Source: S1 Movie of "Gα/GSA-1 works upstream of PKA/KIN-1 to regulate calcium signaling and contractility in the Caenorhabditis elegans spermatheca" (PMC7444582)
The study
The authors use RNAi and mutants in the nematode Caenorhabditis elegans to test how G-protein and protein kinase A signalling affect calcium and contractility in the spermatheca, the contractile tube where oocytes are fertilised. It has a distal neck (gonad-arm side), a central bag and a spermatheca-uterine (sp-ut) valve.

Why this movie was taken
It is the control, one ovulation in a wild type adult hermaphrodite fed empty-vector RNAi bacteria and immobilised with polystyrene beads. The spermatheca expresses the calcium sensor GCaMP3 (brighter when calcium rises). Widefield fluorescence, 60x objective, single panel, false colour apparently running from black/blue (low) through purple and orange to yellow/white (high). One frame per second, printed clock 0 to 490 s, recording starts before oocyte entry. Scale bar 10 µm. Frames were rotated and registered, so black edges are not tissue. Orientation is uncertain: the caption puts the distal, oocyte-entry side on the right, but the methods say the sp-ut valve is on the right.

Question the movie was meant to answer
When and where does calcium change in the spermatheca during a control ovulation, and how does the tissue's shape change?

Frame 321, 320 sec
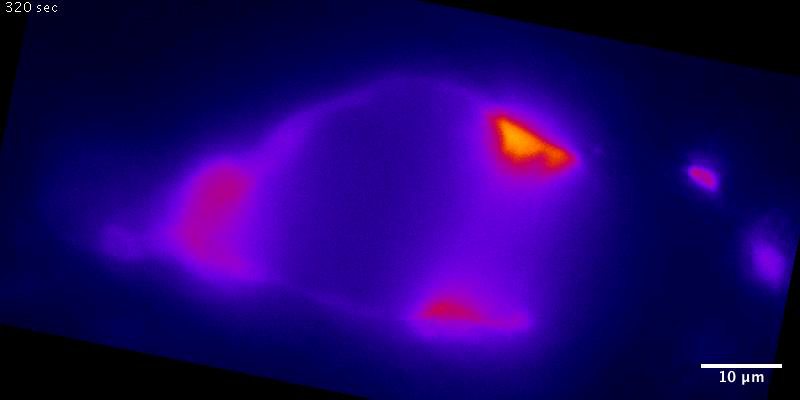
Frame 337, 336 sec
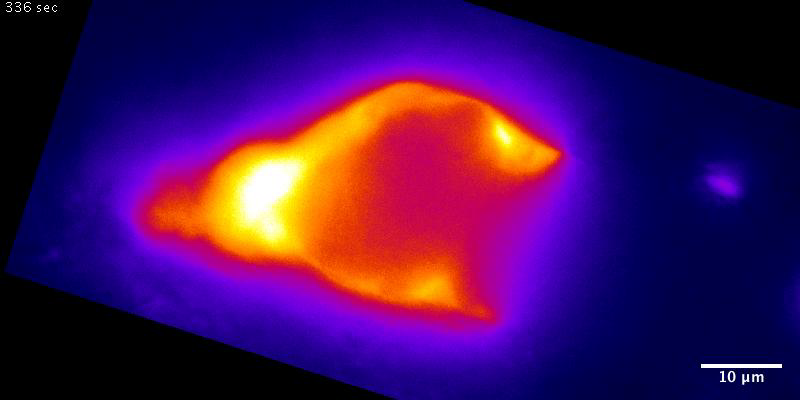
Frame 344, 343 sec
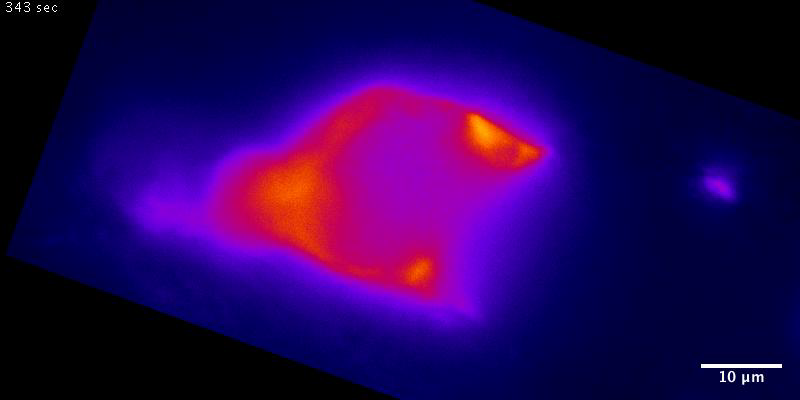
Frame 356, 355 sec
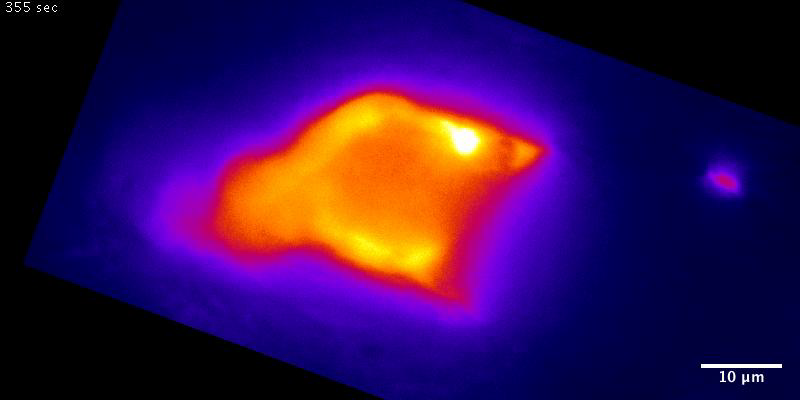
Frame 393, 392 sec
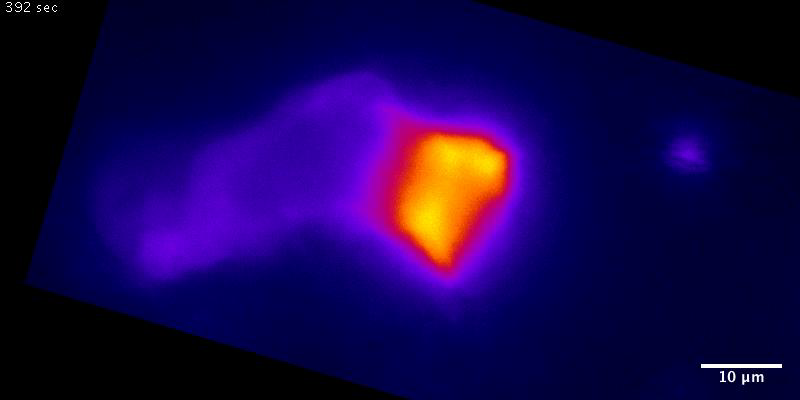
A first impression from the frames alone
The leading site for calcium moves from the distal cap to the exit side, and the neck is filled late and backwards. Seen: before opening, pulses ran from the distal cap toward the mid-bag. In the surge near 336 s the cap and one wall rise first and the neck last. In the surge from about 345 s, one bag wall and its proximal lip lead, the cap is dimmer than before, and the neck fills to its tip only by about 361-367 s. The neck is still lit at 378 s. So the initiation site changes within one ovulation and the travel direction reverses. Inference: neck cells may have a higher release threshold or weaker coupling, or the most loaded or most replenished cells may become the pacemaker. A late neck rise could protect against backflow toward the gonad. Bunched tissue and focus alter brightness but do not easily explain this order.

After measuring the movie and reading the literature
Last calcium surge runs backward toward the neck
In one normal worm ovulation, calcium pulses run from the entry end toward the exit until the exit valve opens, but the last surge starts in the middle of the egg-holding tube and creeps backward, reaching the entry neck about 7 to 12 seconds late.

What could not be tested comes first. There is one control movie, no calcium-blind marker and no measure of stretch, so neither cause nor generality is established. Of the 17 control kymograms in S4 Fig, only one shows a clear backward arm, and it is this ovulation [32, 43].

The spermatheca holds an oocyte, then squeezes the embryo through an exit valve. Published work says calcium pulses start at the entry end and run toward the exit, and suggests distal cells as pacemaker [26, 34]. The first reader proposed that during exit the starting site moves and the last surge fills the entry neck late and backward.

I converted the false colour to intensity [4] and timed the rises. Before opening, the middle of the bag peaked after the cap in six of ten pulses, by 1-2 s, tied in two and was unresolved in two [40]. The neck was mostly tied with the cap.

In the 336 s surge one distal bag wall rose first (330.3 s), then the cap (331.9 s), with the neck last (334.0 s) [30]. In the next surge the bag reached half-rise at 345-346 s, the cap at 350.2 s, the cap-neck junction at 354 s and the neck at 357 s [40]. The order is the same at every threshold and after registering the images [30, 40]. But the neck begins only 6-7 s after the bag when timed at 10% of its rise; the remaining delay is a slow rise, about four times shallower than in the previous surge [40]. The reader's claim that the proximal lip leads is wrong, and the difference between bag walls is at the limit of sampling.

Bunched tissue is a poor explanation: the collapsed neck is dim after 400 s [17]. Local folding is still not fully excluded without a marker, and two separate events, bag and then neck, remain possible.

The other movies do not repeat it (0 of 4). In GSA-1(GF) the distal tip lags slightly in four of four pulses [40], but the paper labels the leading region as distal neck [41], so I no longer count it as support. GSA-1(GF) pulses also stay strongest distally after the valve opens [42].

The source text describes forward travel only [19], yet plots this reversal, unlabelled, in S4A. The nearest paper reports forward waves in wild type and loss of direction after gap-junction depletion [26]; another mentions alternating distal and proximal pulses [35]. Pacemaker shifts with pressure are known in lymphatic vessels [36].

Inference: the still-distended bag becomes the most excitable region and the cap and neck, which have just fired, follow slowly. A fixed refractory time does not suffice, since earlier cap pulses recurred about every 13-17 s. A guard against backflow is untested. This is a measurable reversal in one ovulation, perhaps an individual variation.

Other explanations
1. Folding, motion or focus (about 15%). For: the tissue shortens and the field rotates. Against: order and times hold after registration [40]; the collapsed neck dims again (60 to 18) [17]; GFP-only spermathecae show no signal change in transit in the 2013 paper [26]. Local folding is not removed by whole-image registration. It can still explain the 1 s wall difference.

2. Two separate events, a bag surge and a slow neck rise, without a travelling wave (about 25%). For: neck slope is about four times shallower in B than in A, and 10% onsets are closer (6-7 s) than half-rises [40]. Against: cap and junction lie in order between bag and neck at every threshold [30, 40].

3. Scattered light from the bag (under 5%): it would give near-zero lags.

4. Fixed high threshold or weak coupling of the neck (reader's idea): weakened but not excluded; the neck was tied with or ahead of the cap in 7 of 10 earlier pulses, but the ties may be scattered light [40].

5. Neck guard against backflow: untested.

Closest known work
Nearest: PMC3650001 (Kovacevic 2013; opened, passages read [26, 34]). Same: spermathecal GCaMP in wild type; distal-to-proximal transients, about 8 s to cross; distal pacemaker suggested; inx-12 RNAi gives asynchronous, non-directional waves; final pulse coincides with valve constriction. Left as new: a backward final surge within one wild-type ovulation, with a slow neck rise; not found in the passages read.

PMC12645292 (GOA-1, 2025; opened, passages read [35]). Says wild-type transients alternate in distal and proximal pulses, distal ones strengthening at exit. No backward travel in the passages read.

PMC12148206 (rat lymphatics; opened, passages read [36]). The most pressurised segment sets the pacemaking site, and conduction direction switches. Same kind; different tissue and mechanism.

PMC7340503 (PIEZO): search opening only [22].

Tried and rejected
- Proximal lip as leader in B: rejected [30, 40].
- Cap as leader in A: rejected; a distal bag wall leads by about 1.6 s [30].
- S5 as a repeat of a late neck: withdrawn after Fig 3C' labelled the leading region 'distal neck' [40, 41].
- Uniform 2-5 s forward lag before opening: narrowed to 1-2 s in 6 of 10 pulses by peak time [40].
- A 12 s late start of the neck: narrowed; at 10% of rise it is 6-7 s [40].
- Rigid motion as the cause: not supported; registration leaves the order unchanged [40].
- A check crashed after two ROIs and was rerun as [40]. Cap half-rise from a window starting at 340 s failed because A was still decaying [17]; later windows worked [10, 30, 40].
- Saturation counts include scale bar and clock and were not used [4].

